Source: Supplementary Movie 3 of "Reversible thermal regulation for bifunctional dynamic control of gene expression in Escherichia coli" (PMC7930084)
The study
The authors build a temperature-controlled gene switch in E. coli, based on the heat-sensitive repressor CI857 and a second repressor, PhlF, and use it to control different target genes at different culture temperatures.

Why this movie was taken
It collects original images used to measure cell lengths at one constant temperature. The strain is E. coli JM109SGL carrying constructs 145+221, in which the switch controls the cell skeleton gene mreB and the cell division gene ftsZ. Cells were grown for 12 h in LB medium at 30 °C, then diluted and imaged. Companion movies show 33 °C and 35 °C. Images are greyscale transmitted light with no fluorescent marker (methods: bright-field; figure legend: confocal). The movie is described as about 10 randomly selected images with at least 150 cells in total, so it is apparently a series of separate fields, not a time course; no clock is printed. One panel. The bar printed in the frames is 10 µm (the supplement says 2 µm).

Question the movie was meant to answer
What shape and length do these cells have when grown at 30 °C?

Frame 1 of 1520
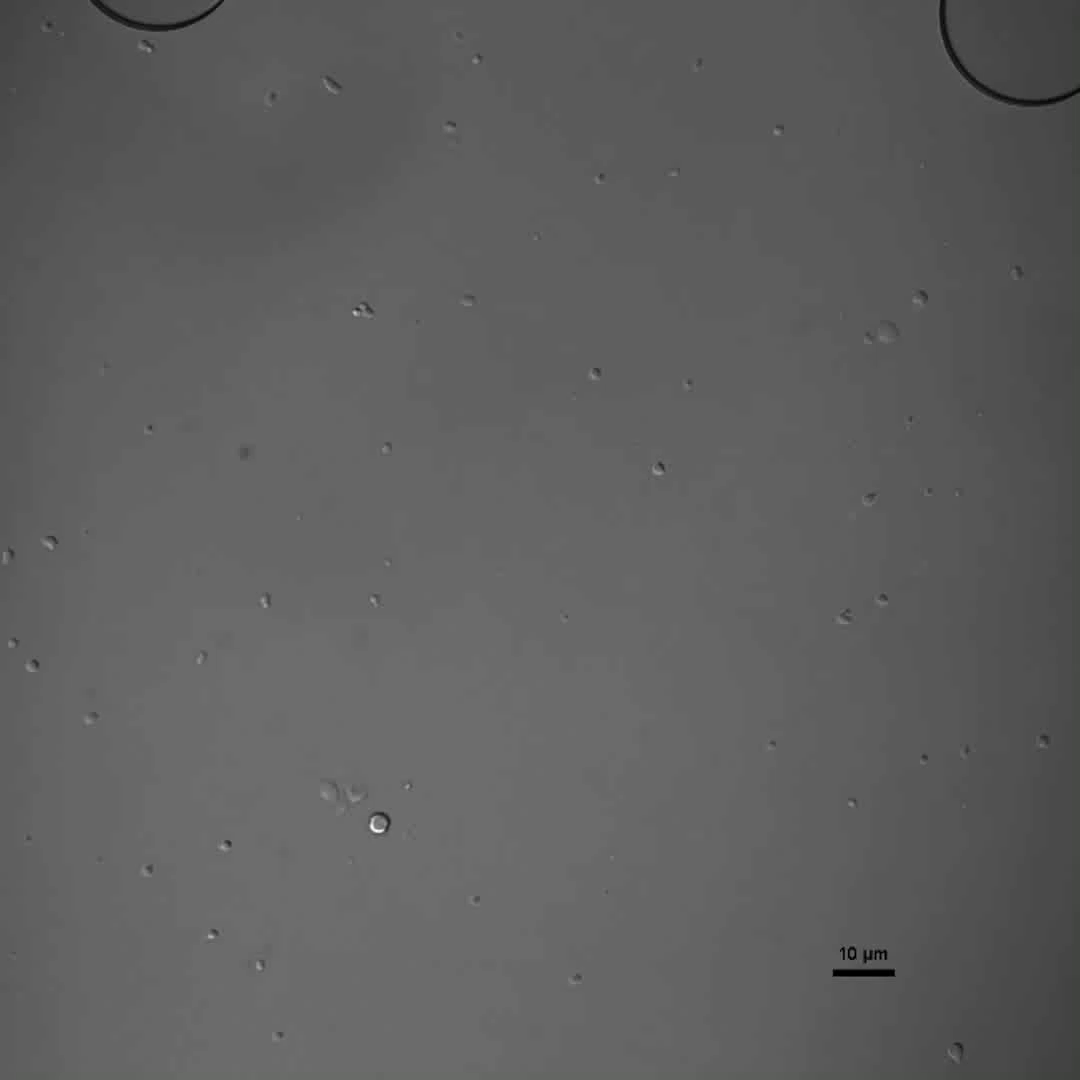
These are E. coli whose shape depends on two tubulin- and actin-like systems now under a thermal switch. Normally, MreB filaments guide wall synthesis along the cell's sides, maintaining a rod, while FtsZ assembles into the midcell ring that drives division. With too little MreB, rods round up; with too little FtsZ, they keep elongating without dividing. In general, CI857 represses its promoter at 30 °C and loses its grip as temperature rises. If that promoter drives PhlF, as the two-repressor design suggests, warming would turn one set of genes on and PhlF's targets off. The experiment asks which shape the 30 °C setting produces.

After 12 h at 30 °C, the population is mostly short and rounded: scattered single cells are compact, roughly 1–2 µm across by the printed bar, with no filaments. A few remain oval or short rods, the longest about 3–4 µm, and one small cluster may be recently divided cells or simply cells stuck together. This fits division continuing while side-wall elongation is weak, probably FtsZ sufficient and MreB low, although neither protein is visible. Stationary-phase shortening could contribute, and end-on rods would also look round. The few larger, pale round bodies may be swollen cells, but their identity is uncertain.

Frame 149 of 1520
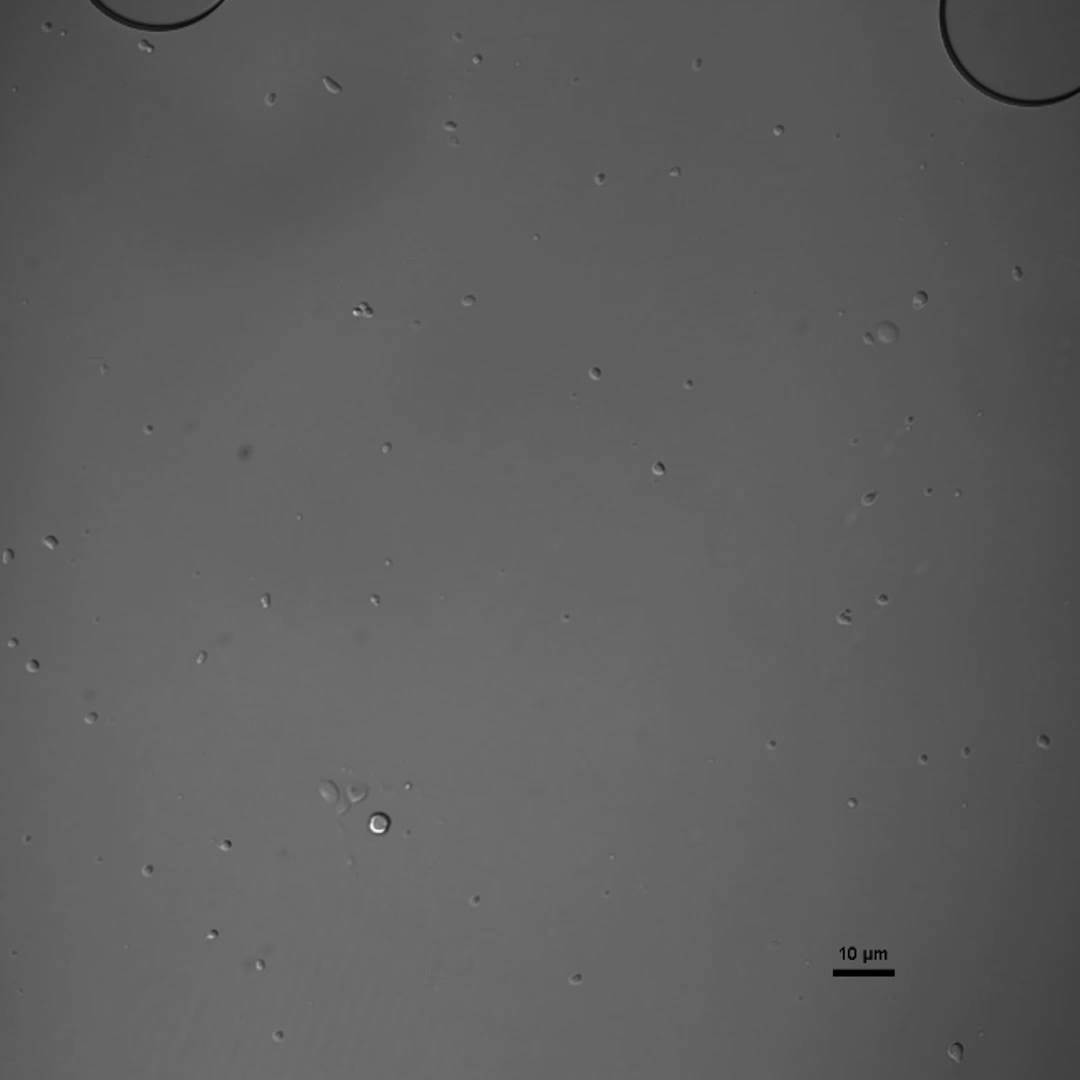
The same cells are held in view with no growth, division or movement, so this is one field shown as a still and says nothing about growth rate or motility. The length distribution is the only biological readout here.

The image is now better resolved, which refines my earlier description: many compact cells are slightly oval or short rods rather than true spheres. That suggests side-wall elongation is reduced but not abolished, probably through low rather than absent MreB, with enough FtsZ to keep cells dividing short. Stationary-phase shortening after 12 h remains an alternative. The printed 10 µm bar is the plausible one, since a 2 µm bar would make most of these cells about 0.2–0.4 µm across, too small for E. coli.

The pale bodies, some 3–4 µm wide, have smooth outlines and weak contrast, so they may be swollen cells that have lost dense cytoplasm, but a still cannot confirm lysis or even that they are bacteria.

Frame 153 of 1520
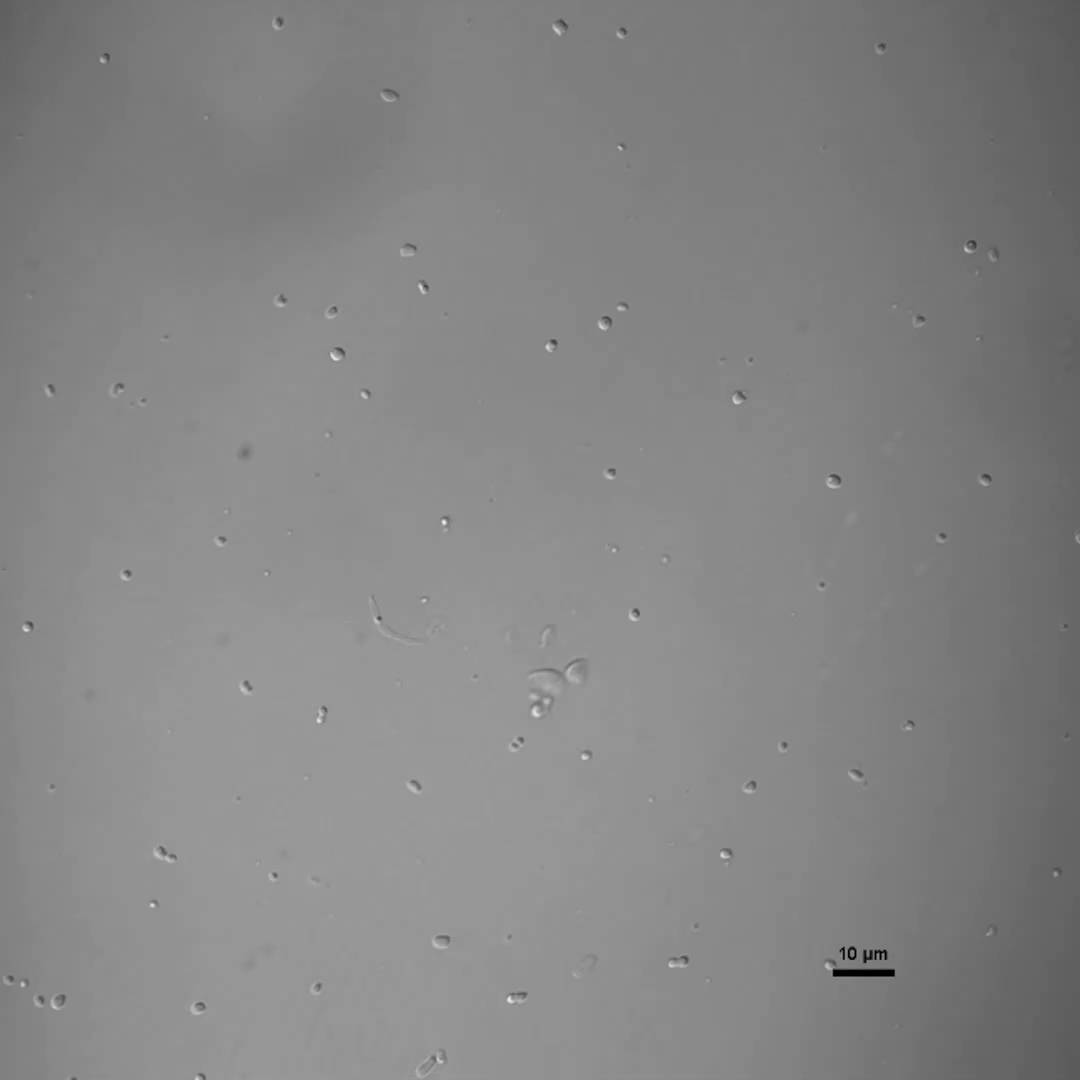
The 30 °C population keeps the same phenotype in a second, independent field: most cells are again compact spheres or short ovals about 1–2.5 µm across, so the rounding was not peculiar to the first field. These are different cells, so nothing here shows one cell changing shape.

Several cells now appear as doublets, two rounded halves joined end to end and about 3–4 µm long in total. They probably are daughters still joined at, or just past, the septum, which would mean FtsZ is sufficient for division while low MreB limits side-wall growth. Cells that simply stuck together would look similar.

One pale, curved, smooth-sided tube is about 12 µm long and 1 µm wide, the width of a normal rod, with a small dense body lying on it. It could be an emptied filamentous cell, so rare division failure is possible, but debris is not excluded. A pale rod of about 5 µm also extends the length range. Pale, swollen bodies recur beside small round cells, which makes them a repeated feature of the sample; lysing cells or released membrane are plausible.

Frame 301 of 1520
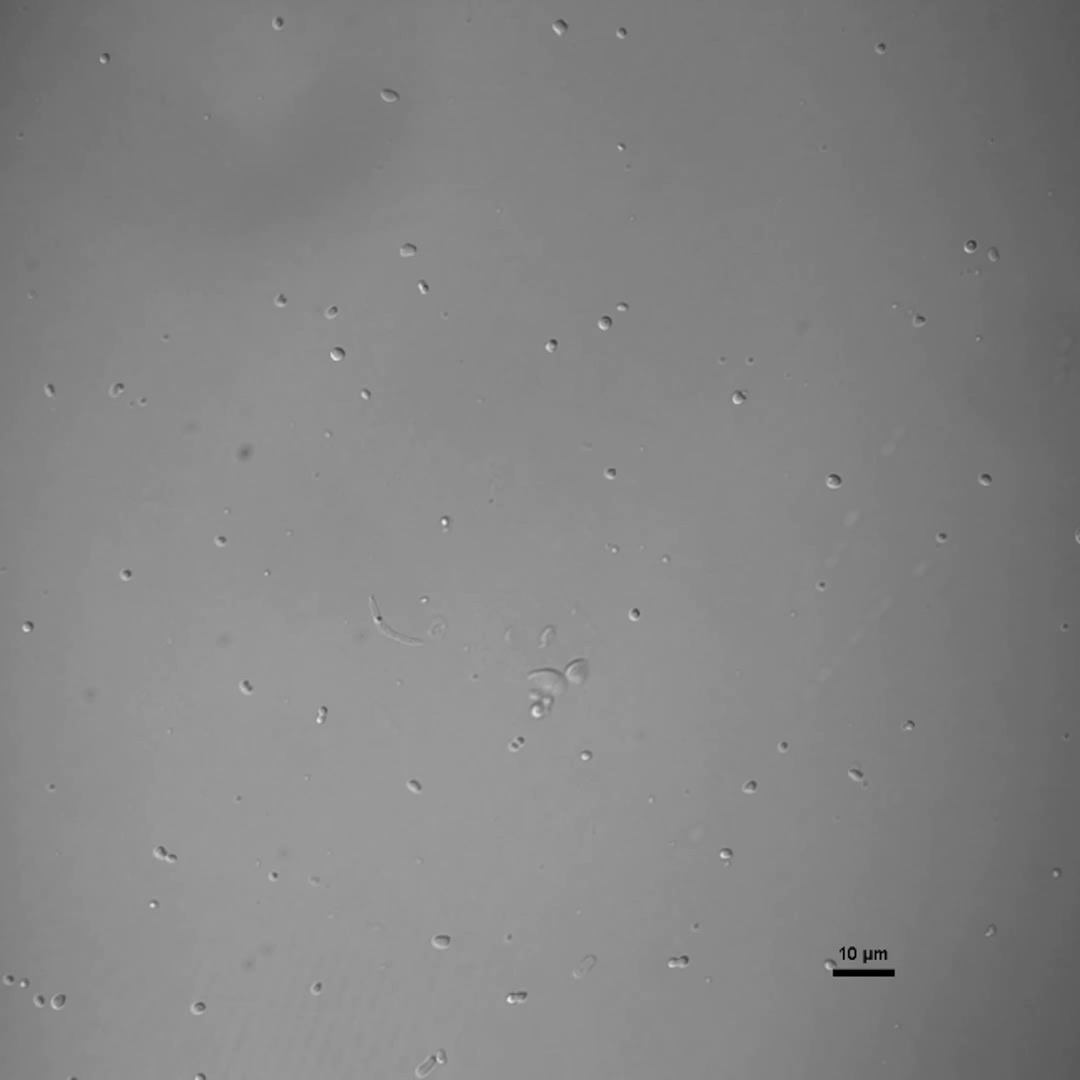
The cells did not visibly change: every cell, doublet and pale body keeps its shape and place, because this is the same field held as a still. The doublets that stay joined are therefore not evidence of stalled division.

The settled image does sharpen the reading of division. Some doublets have two similar halves with a clear waist, as expected if FtsZ places the septum near midcell. At least one pair is uneven, a larger cell touching a smaller one, and bodies of about 1 µm or less are scattered nearby. In other *E. coli* work, excess FtsZ allows extra divisions near the poles and yields minicells, and misplaced septa also occur in rounded cells. Either could apply here, but chance contact and debris would look similar.

The curved pale tube is separate from the pale round body beside it and has two parallel side walls along its length. That makes an emptied filament more likely than shapeless debris, yet it is still a lone exception in a short-celled population.

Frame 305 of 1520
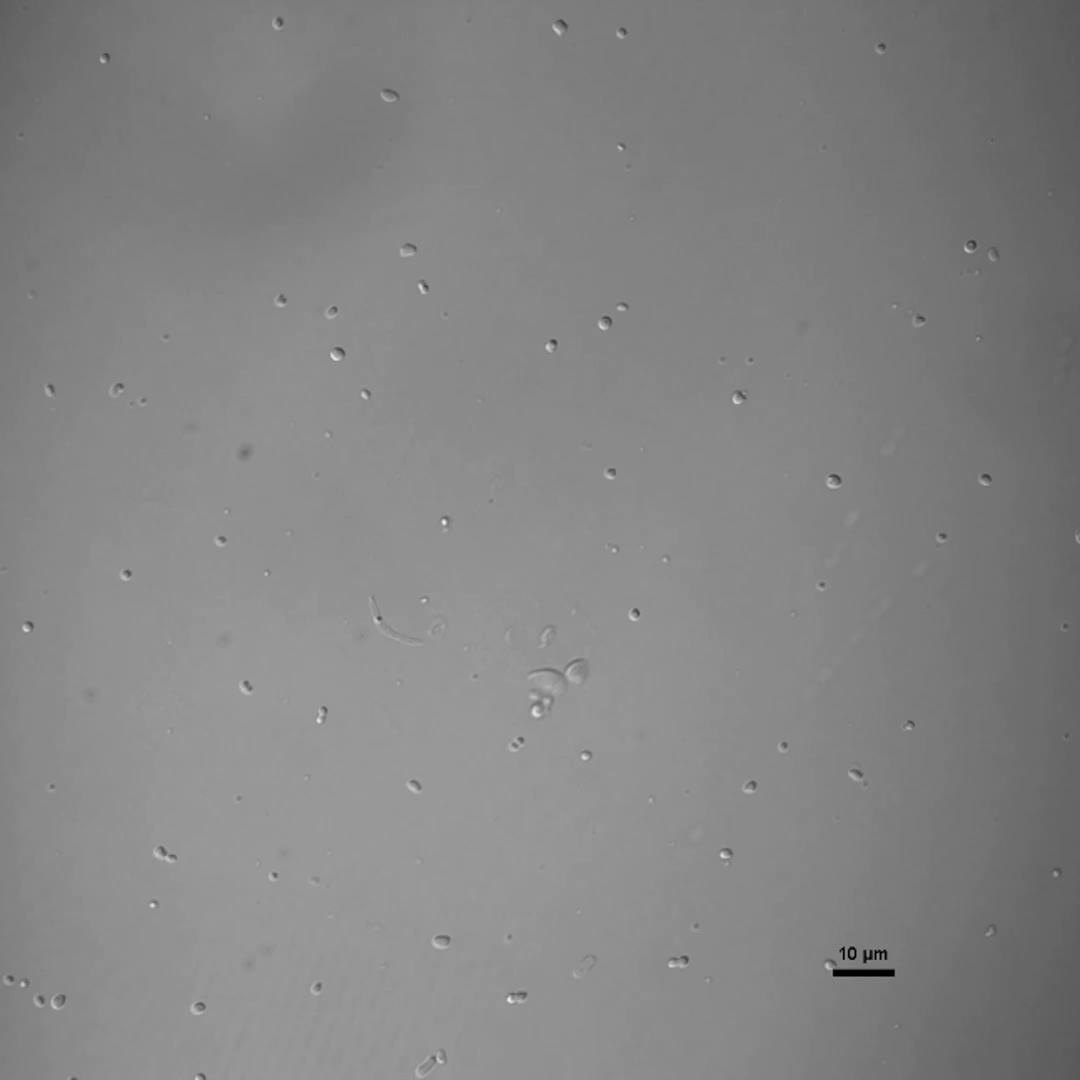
The cells did not visibly change. Every round cell, doublet and pale body keeps its outline and place, including the smallest bodies, which would jitter by Brownian motion if they were free in live footage. This is still the second field held as a still, so it adds no independent cells to the 30 °C length distribution and says nothing about growth, division or lysis.

One cell near the lower edge is worth adding: a short rod of roughly 4 µm with a small round body at one pole. It shows that some cells keep straight side walls, which supports reduced rather than absent MreB activity, probably varying from cell to cell. The polar body could be a minicell-like product of an off-centre FtsZ ring, but a small cell resting against the pole would look the same.

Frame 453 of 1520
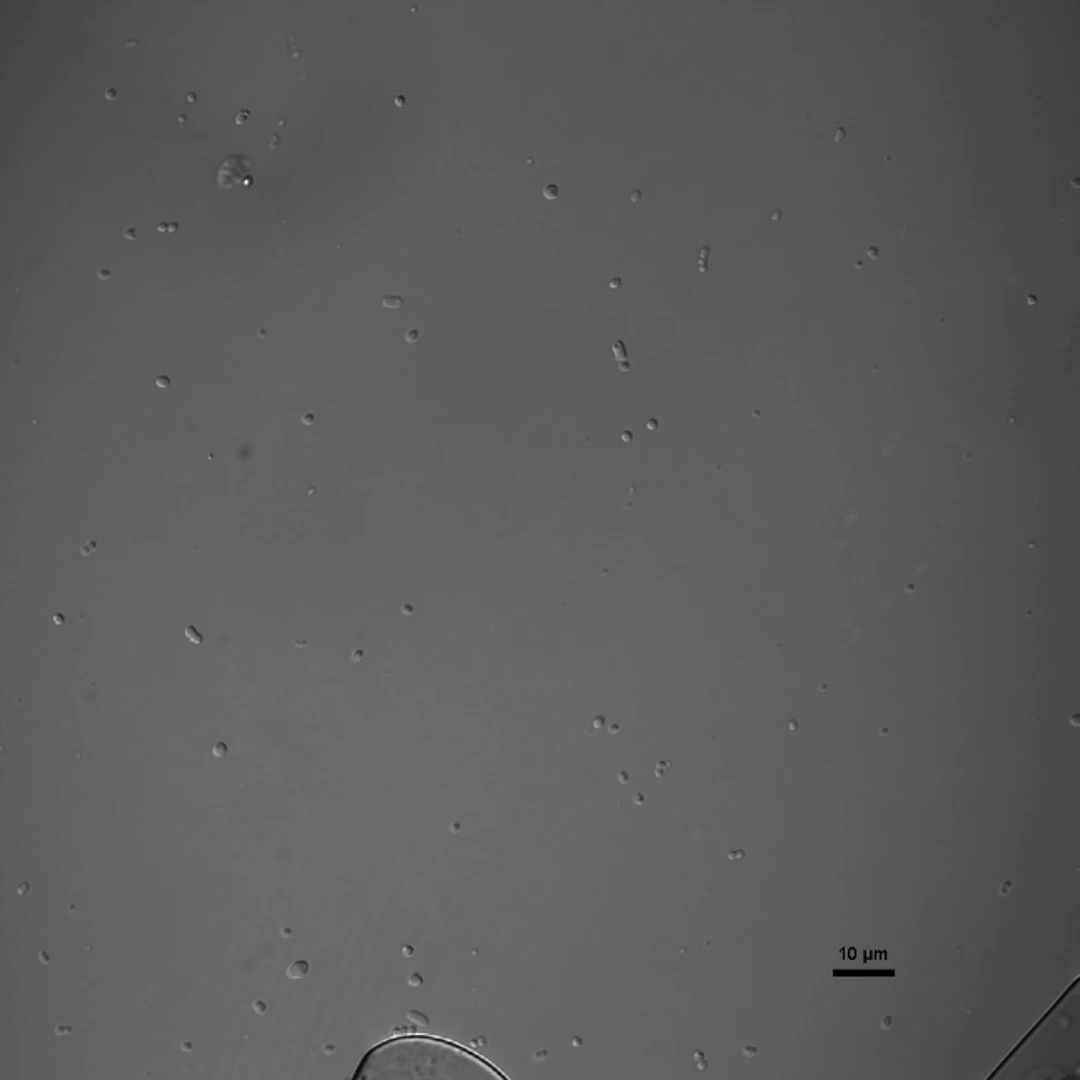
The 30 °C population shows the same short-celled phenotype in a third field: most cells are spheres or ovals about 1.5–2.5 µm across, with a few straight rods of roughly 3–4 µm. No filament appears, so the curved pale tube remains a lone exception. These are new cells, held as a still, and show no growth or division.

Joined cells are again common. Besides doublets, one straight row about 4 µm long seems to have three lobes, as expected if cells begin another division before their daughters separate. Another small group bends off-axis; in other *E. coli* work, MreB-depleted spheres lose a stable long axis and can change division plane, though chance contact would look similar. A rod of nearly 4 µm with a round body of about 1.5 µm at its pole, roughly 5.5 µm together, repeats the uneven pattern, probably reflecting an off-centre septum or sufficient to excess FtsZ.

A pale, grainy body about 5–6 µm wide may be a swollen or lysed cell. The much larger smooth-edged shapes are probably air bubbles, not giant cells.

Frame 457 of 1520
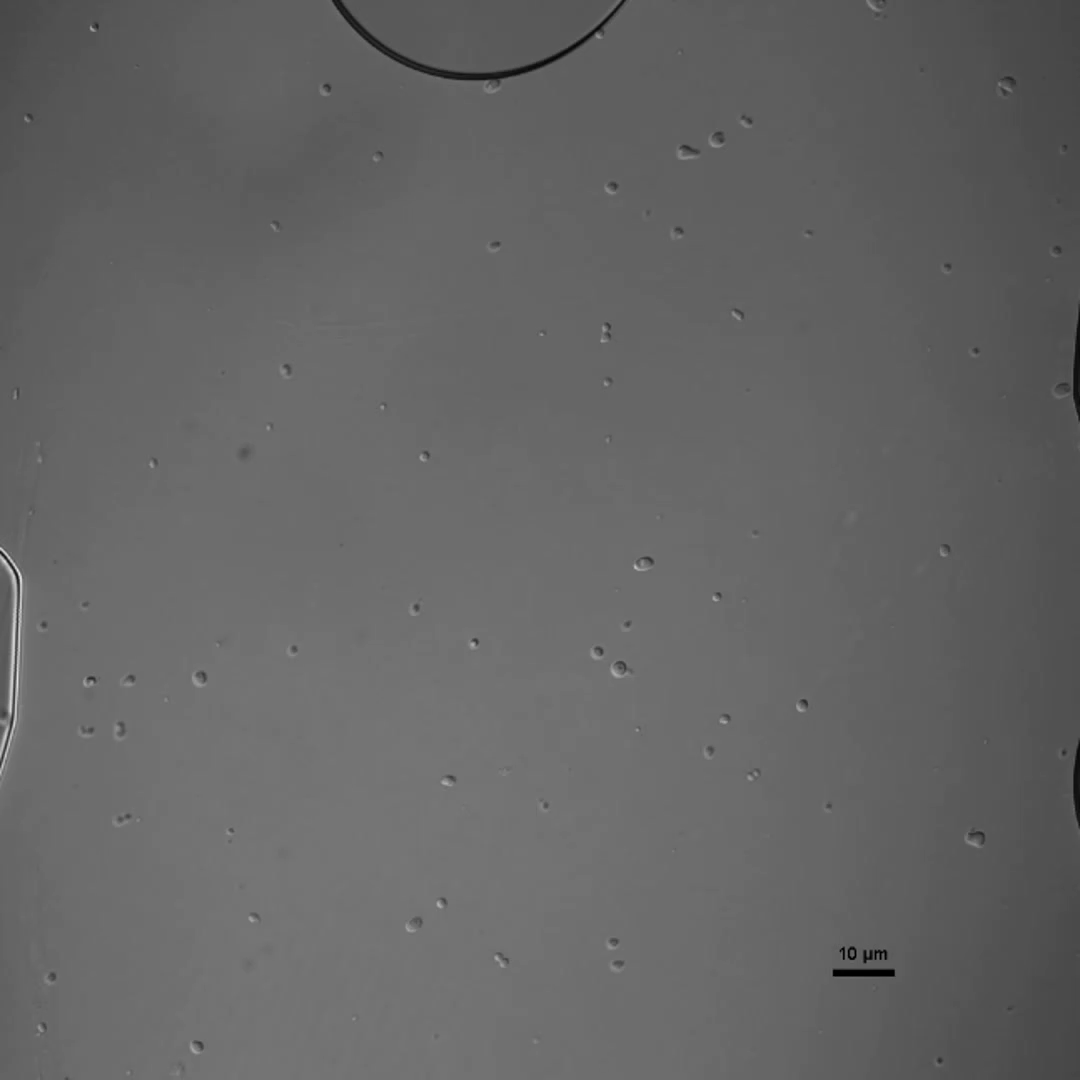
The 30 °C cells keep the short, rounded form in a new field, so these are again different cells and no individual cell was seen changing shape. Most are spheres or ovals about 1–2.5 µm across, with no filament and hardly a clear straight rod, making this the roundest field so far.

Width adds evidence here. Several cells are about 2.5–3 µm across, whereas normal *E. coli* rods are about 1 µm wide. If the printed bar is right, neither end-on rods nor simple stationary-phase shortening explains this well, so these cells have lost width control. Cells with *mreB* repressed become spherical and larger in other work (PMC11222570), which fits low MreB, but overproduced MreB also widens *E. coli* (PMC7029139), so width alone does not say which way MreB changed.

Division probably still works. A doublet about 3.5 µm long has a clear waist, and one broad round cell seems split by a line that could be a septum, as expected if FtsZ can constrict a widened cell. A pear-shaped cell about 4 µm long, a lobed one and a large sphere with a tiny attached body could reflect uneven wall growth or off-centre division, though touching cells could look alike.

